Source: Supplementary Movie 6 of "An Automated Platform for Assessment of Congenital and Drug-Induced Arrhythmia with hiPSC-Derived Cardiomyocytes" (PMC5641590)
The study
The authors build an automated 384-well imaging method to record electrical activity optically in monolayers of human iPSC-derived cardiomyocytes, and test reference drugs and patient-derived cells.

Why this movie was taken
It is one of a set comparing untreated cells with cells given different doses of dofetilide, a blocker of the hERG potassium channel. Cells are iCell cardiomyocytes from a healthy donor, with drug added about 5 min before imaging. The dose is 11 nM in the movie legend, but the main text gives 33 nM. Single panel. Green: VoltageFluor2.1.Cl, a plasma-membrane voltage dye, brighter when the membrane depolarises. Blue: Hoechst (nuclei); only one Hoechst image was taken, after the time series, so the blue is probably a still overlay and cannot show motion. Recorded at 33 Hz for 20 s with a 20x objective, played in real time; about half the file's frames are duplicates. No scale bar.

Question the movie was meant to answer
How does the voltage signal behave over time in cells given this drug, and do the cells visibly move?

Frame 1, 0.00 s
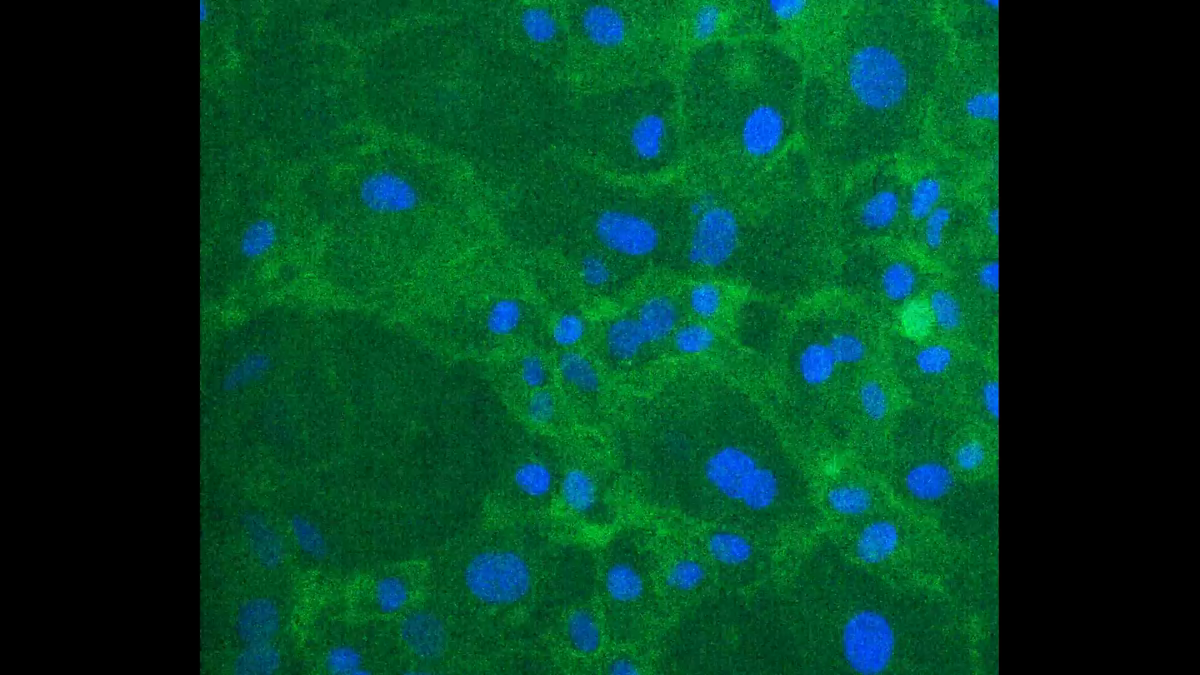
This is a monolayer of human iPSC-derived cardiomyocytes, which normally fire spontaneously and pass each action potential to their neighbours through gap junctions. Sodium and L-type calcium current depolarise the membrane, the calcium entry triggers contraction, and potassium currents, notably IKr through hERG, bring the voltage back down. Dofetilide blocks hERG, so repolarisation should slow and the action potential lengthen; strong block can allow early afterdepolarisations. The dose here is uncertain (11 or 33 nM), but either is enough to expect substantial IKr block. VoltageFluor sits in the plasma membrane and brightens on depolarisation, so the movie tests how long each beat stays bright and whether the cells shorten.

The cells form a continuous sheet of unequal thickness: dye is stronger along cell borders and where small nuclei crowd together, and weaker over broad areas that are probably thin, spread cells. These differences reflect how much membrane and dye lies in the light path, so they do not rank cells by voltage. Some nuclei lie in touching pairs, possibly in binucleate cells. One compact, very bright body is probably a rounded, unhealthy cell. One frame cannot show whether the sheet is resting or mid-beat; only a change in the same membrane over time can.

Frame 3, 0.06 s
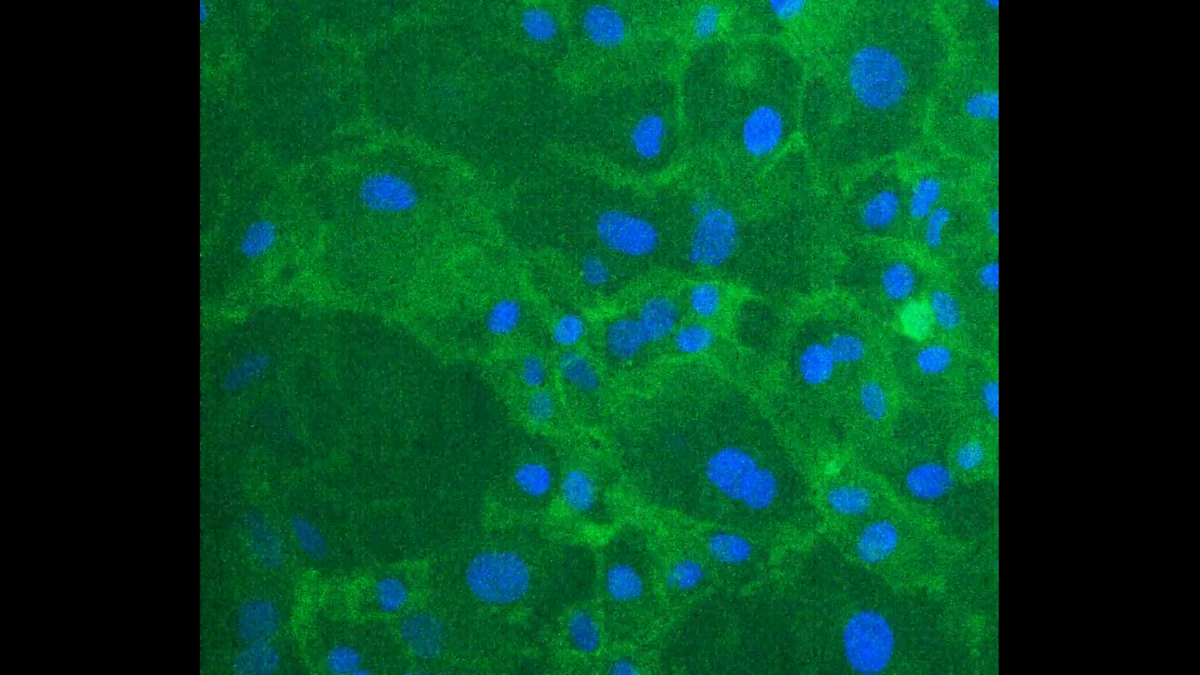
The sheet cannot be credited with an action potential here, although the dye signal jumps by about 8% along borders and in thick areas. The broad, thin areas brighten almost as much in proportion, about 6-7%. A shared depolarisation should show mainly where excitable membrane fills the light path, so an equal lift everywhere suggests the recording or encoding starting up. Two other dofetilide-treated wells in this set begin with the same jump, which makes a coincidental upstroke in this one unlikely.

Whether the cells are resting, on a plateau or partly repolarised is therefore still open. IKr block could hold them at any of these levels, and the dye gives only changes in voltage, not its absolute value.

Cell borders keep their positions, so no shortening is visible in this very short time. The nuclei cannot test this, being a still overlay.

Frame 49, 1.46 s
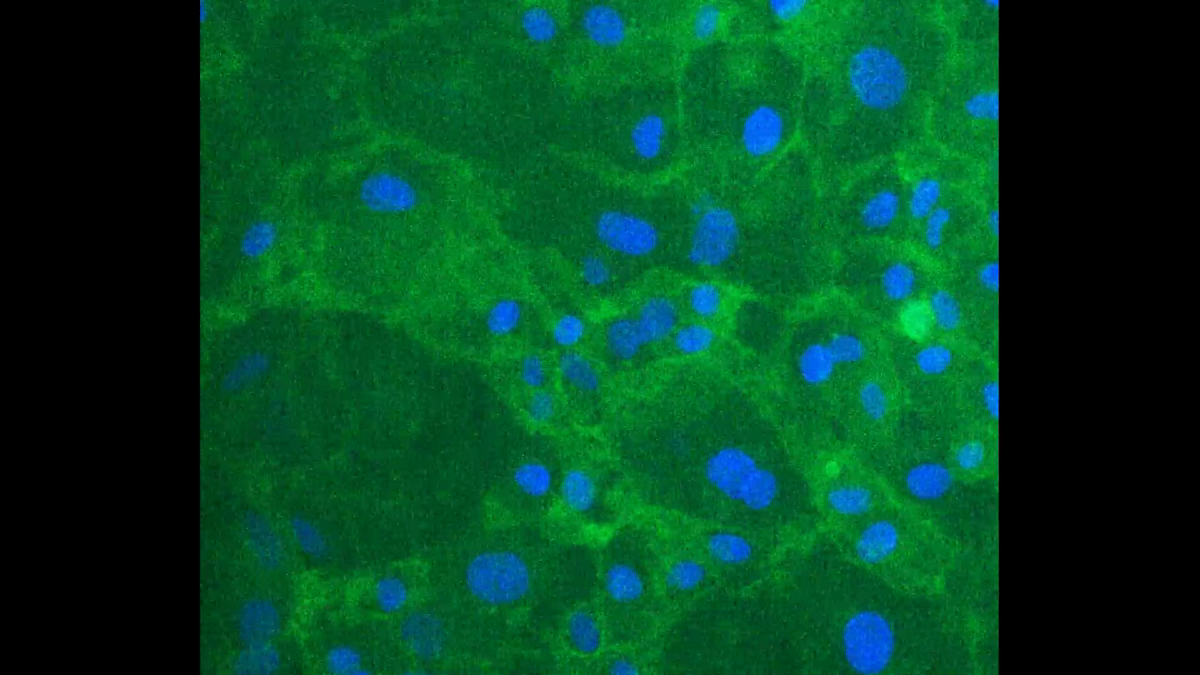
The sheet makes one small, slow depolarisation and then falls back. VoltageFluor rises from about 0.45 s, peaks at 0.55 s roughly 2.5% above its starting level along borders and in thick areas, and declines to a low by about 1.3 s. The brightness of the still nuclei does not follow it, and the rise and fall are shared across the field, so the membranes are the likely source.

The rise takes about 0.1 s and stays small. It could be an early afterdepolarisation, a second depolarisation before repolarisation is complete, on a beat that began before recording. With IKr blocked, membranes linger at voltages where L-type calcium channels can reopen. A weak beat from partly inactivated sodium channels would look much the same. The start of the file is almost frozen by encoding, so the preceding voltage cannot be recovered.

At 1.40-1.46 s the dye begins to edge upward, as it would during slow diastolic depolarisation or the foot of an upstroke. No coordinated contraction is visible.

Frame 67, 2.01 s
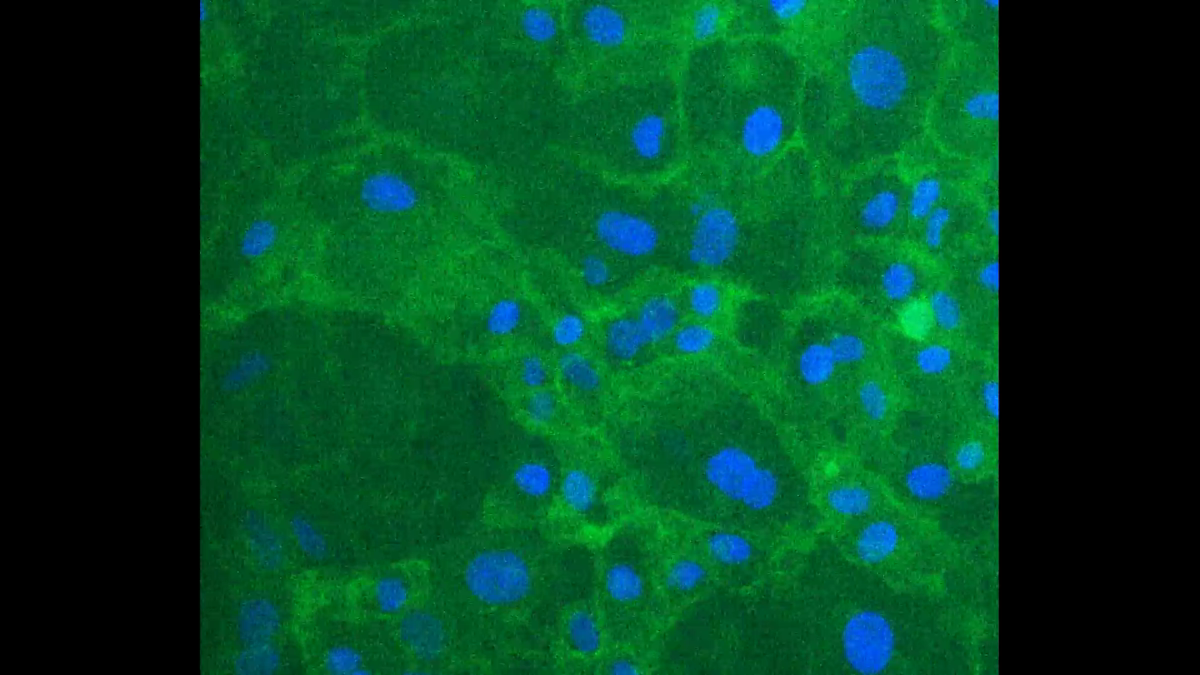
The sheet fires an action potential. VoltageFluor jumps by about 6% between 1.46 and 1.52 s along borders and in thick areas across the whole field, while the broad pale cells change much less. A step this fast and shared is what sodium and calcium current would produce in cells coupled by gap junctions.

Repolarisation begins at once, without a flat plateau: the signal has lost half its height by about 1.75 s, then falls more and more slowly. At 2.01 s it is still clearly above the level before the beat. Untreated cells in the same set hold a plateau for about half a second and then drop sharply. This triangular shape, quick early and slow late, fits loss of IKr, and the IKr blocker E-4031 similarly triangulates action potentials in iPSC-cardiomyocytes (PMC7889062).

A bright strand bordering the large pale cell appears to shift by about 2% of a nuclear diameter at 1.6-1.8 s and then returns. The movement follows the upstroke, as expected if calcium entry triggers weak shortening.

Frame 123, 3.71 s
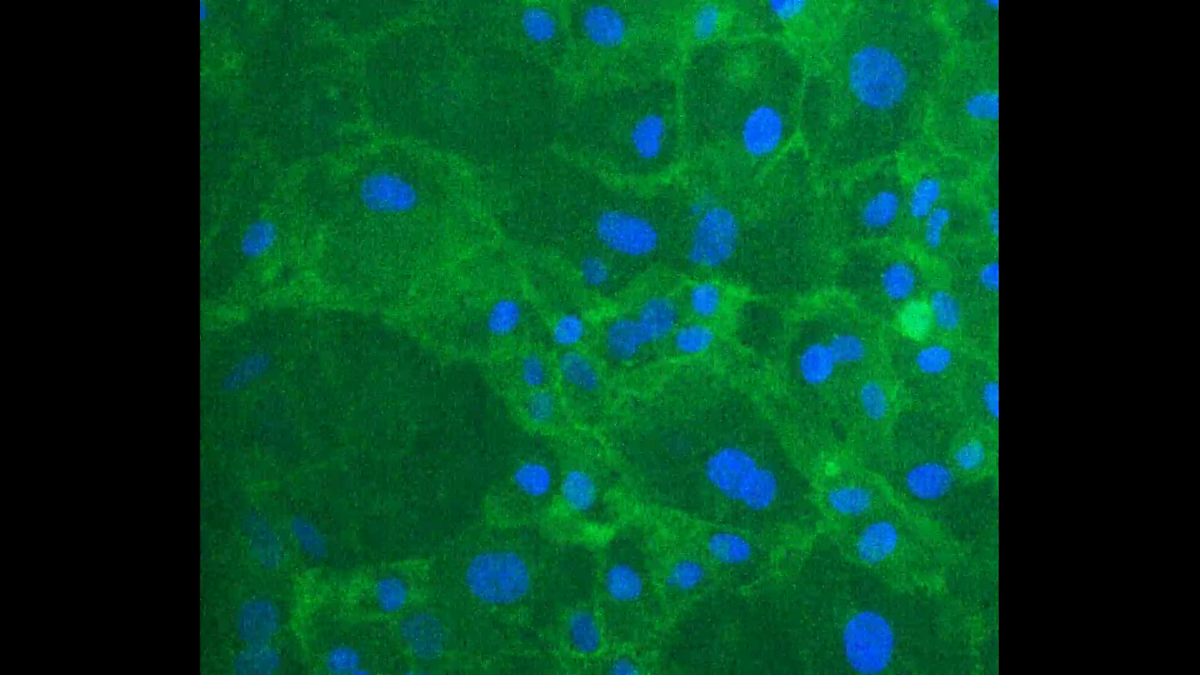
The sheet fails to repolarise cleanly and produces two probable early afterdepolarisations. Before VoltageFluor regains its pre-beat level it rises again, peaking at 2.25 and 2.80 s, each time by about 2%, roughly a third of the main upstroke. Both rises appear throughout the field, so coupled cells share them; a few isolated cells could not explain that.

With IKr reduced, repolarising current is too weak to carry the membrane quickly through the voltages at which L-type calcium channels recover and reopen. That is the usual explanation for such oscillations, though dye alone cannot identify the current, and small beats from partly repolarised membrane are an alternative. Only after the second does the signal fall to a low, by about 3.2-3.5 s, so this beat takes about 1.5 s to recover, against about 0.6 s in untreated cells of the same set.

The grain near 2.6 and 3.4 s is video refresh and does not set the timing of these rises. By 3.71 s the dye is edging up again. No movement clearly follows the two small depolarisations.

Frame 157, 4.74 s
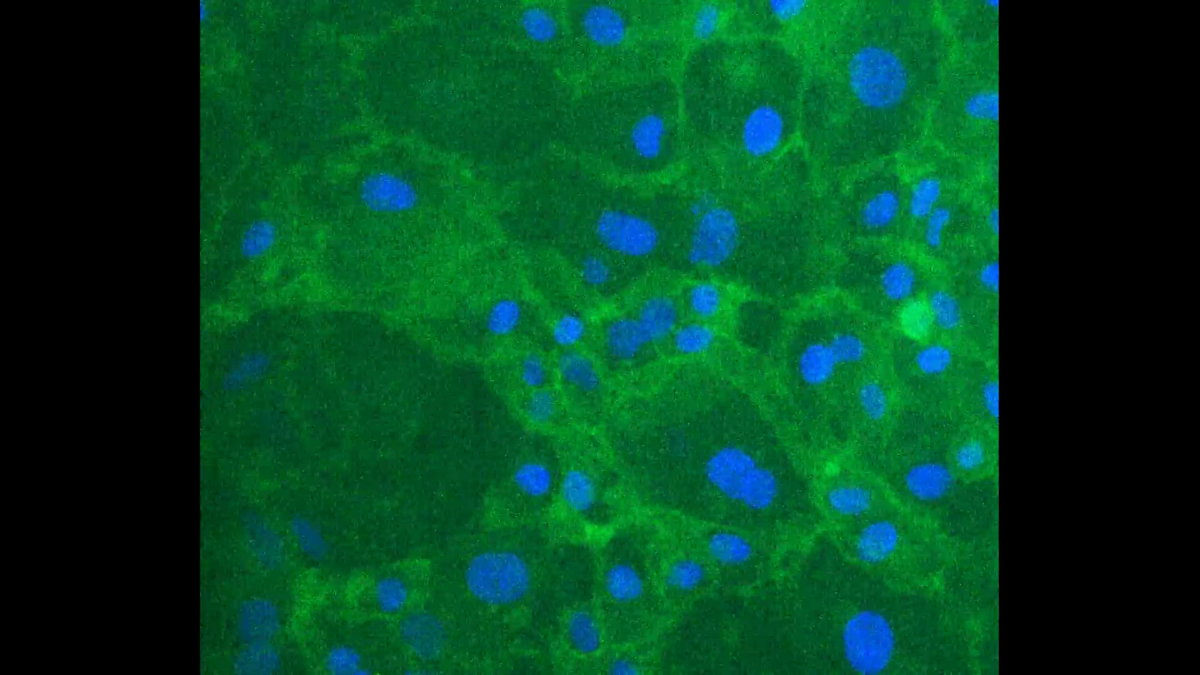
The sheet fires its next full action potential. VoltageFluor steps up by about 6% between 3.71 and 3.77 s across borders and thick areas, some 2.25 s after the previous upstroke. Sodium and calcium channels must have recovered enough during the preceding low for a shared, rapid depolarisation.

Repolarisation again starts quickly, slows, and is interrupted. The dye is down to just above its pre-beat level at 4.26 s, rises to a small peak at 4.44 s, and falls back by 4.74 s without reaching the earlier low. The same order in two successive beats makes an early afterdepolarisation more convincing than a chance fluctuation. The video refresh also falls near 4.26 s, but the rise lasts several exposures afterward and the nuclei do not brighten with it.

The bright strand bordering the large pale cell appears to shift slightly at about 3.8-4.0 s and then returns, consistent with a weak local contraction. The dim gap beside the central nuclear cluster does not change reproducibly with voltage.

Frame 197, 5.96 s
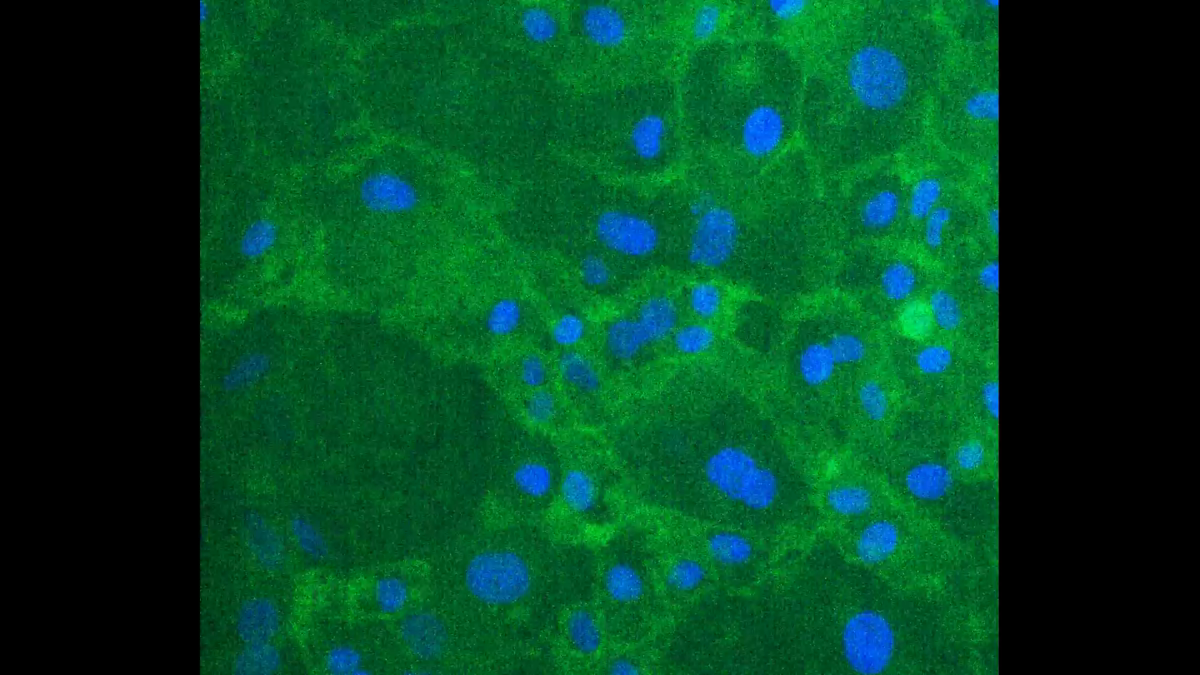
The sheet makes a second early afterdepolarisation on the same beat and then repolarises. VoltageFluor rises from about 4.9 s to a peak at 5.05 s, nearly 3% above the dip before it, then declines slowly to its lowest level by 5.84 s. The small peaks after the main upstroke at 3.77 s are about 0.6-0.7 s apart, close to the spacing in the beat before, which suggests a repeating oscillation of the late action potential.

From upstroke to final recovery this beat again lasts about 1.5 s. Weak IKr would let inward calcium current win briefly each time repolarisation stalls, until slower outward currents finish the job; which currents end the sequence cannot be seen here.

The signal climbs again at 5.90-5.96 s, first slowly, like diastolic depolarisation or the foot of the next upstroke. Softer borders at 5.96 s coincide with a grainy video refresh and do not by themselves show contraction.

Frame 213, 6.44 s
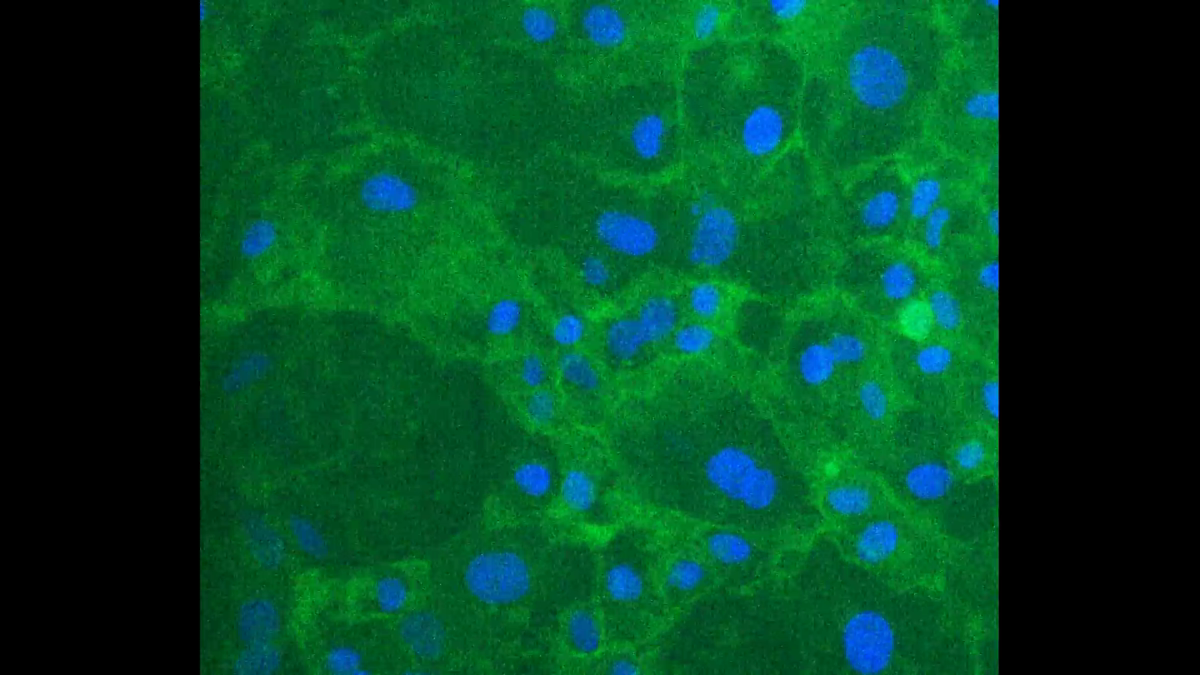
The sheet fires another action potential, completing the rise that had just begun. VoltageFluor reaches its peak by 6.02 s, more than 6% above the preceding low, throughout the borders and thick areas. It comes about 2.25 s after the last upstroke, so the cells are beating slowly but, so far, evenly. Untreated cells in the same set beat every 1.6 s.

The peak is again brief. More than half the height is lost by about 6.26 s and the fall then nearly stops, leaving the dye well above its pre-beat level at 6.44 s. The membrane is therefore held partly depolarised, as expected when IKr is too weak to finish repolarisation, and in a state from which calcium channels could reopen.

The bright strand beside the large pale cell appears to shift at 6.1-6.2 s and is back by about 6.4 s. This is clearer than at the two earlier beats, though still only about 2-3% of a nuclear diameter.

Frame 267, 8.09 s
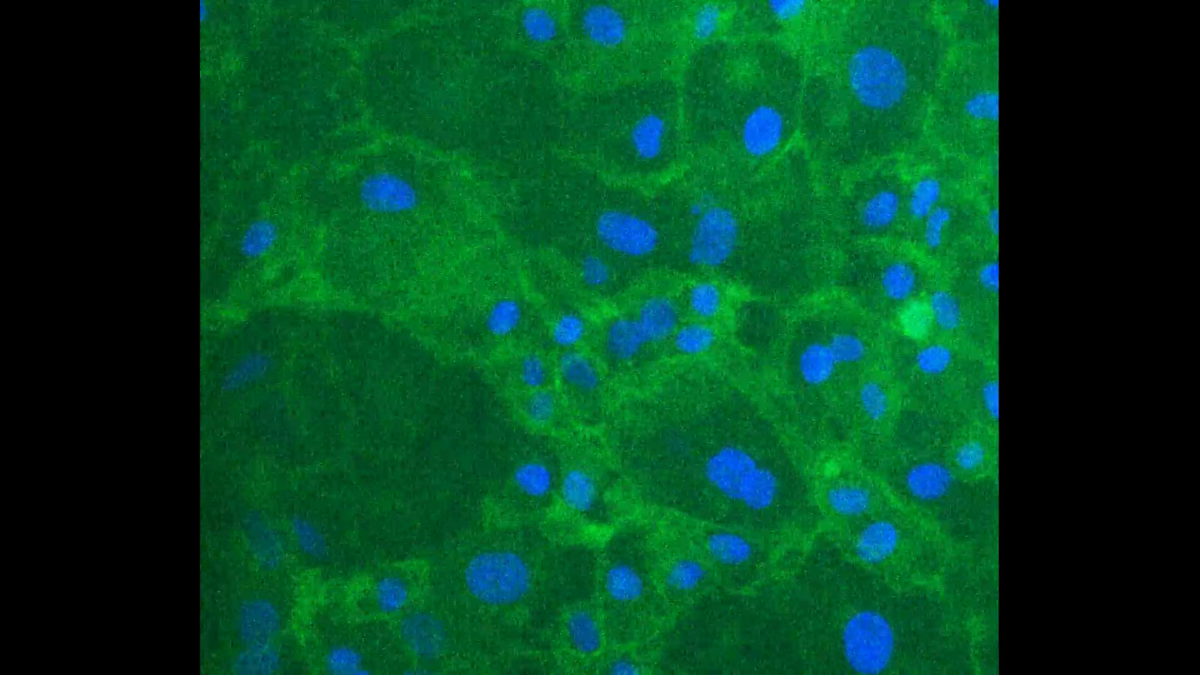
The sheet adds two probable early afterdepolarisations before it can repolarise. VoltageFluor rises to small peaks at 6.75 and 7.29 s, about 1.5 and 2.5% above the dips before them, and the second is larger, as it was in the two previous beats. Nearly all parts of the field take part, so gap junctions keep neighbouring cells together even while repolarisation is unstable.

The dye then falls to its low at about 7.84 s, giving roughly 1.5 s from upstroke to near-complete recovery. It stays low only briefly before turning upward at 8.09 s, probably the start of another upstroke. The resting phase is short because most of the cycle is spent finishing the previous action potential.

No displacement clearly follows either small peak. The sharpening and softening of the dim gap beside the central nuclear cluster does not track voltage, and is more likely noise or encoding than contraction.

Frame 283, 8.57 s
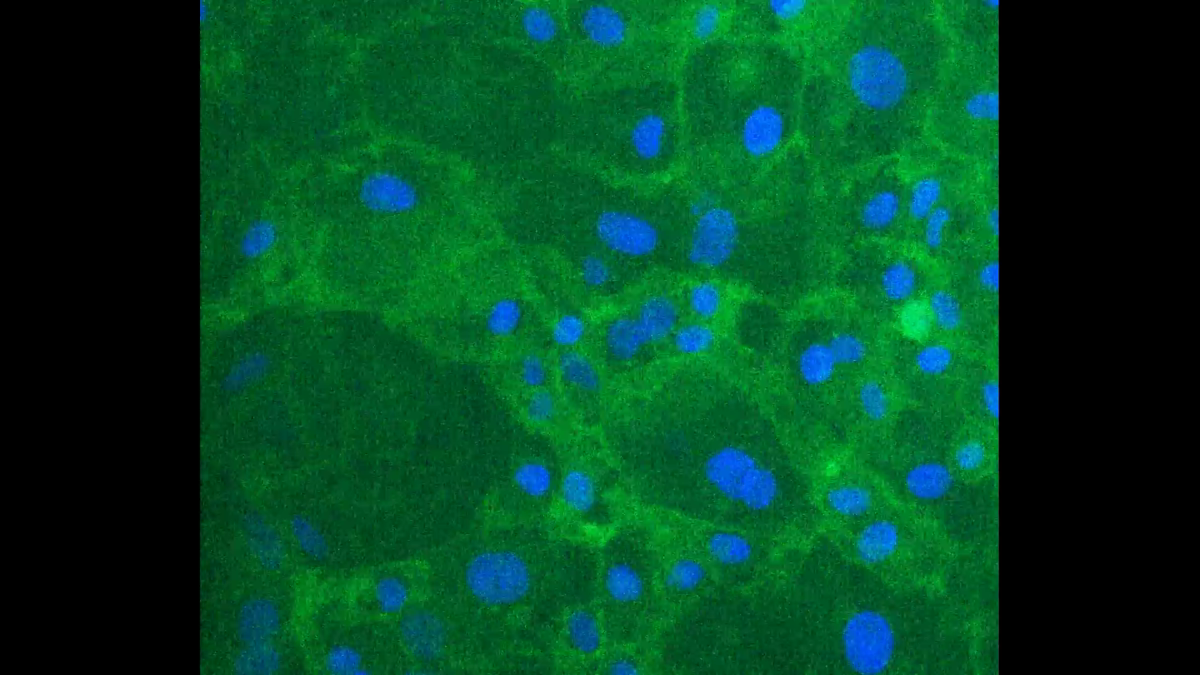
The sheet completes the upstroke that was starting at 8.09 s: VoltageFluor peaks at 8.15 s, about 6% above its preceding low, across borders and thick areas. This beat comes about 2.1 s after the last.

The decline is again immediate and triangular. The signal is back near its middle level by 8.45 s and continues slowly down through 8.57 s, so within this interval it shows a single peak with no flat plateau. Early repolarisation is faster than in untreated cells, which hold depolarised for about half a second. A smaller calcium current, from channels that had little time to recover after the long preceding beat, could explain that, but the dye does not measure currents. The drop is spread over several exposures and is not confined to the refresh at 8.57 s, so most of it is repolarisation.

Any shift of the strand beside the large pale cell is weaker here than at the previous beat and close to noise.

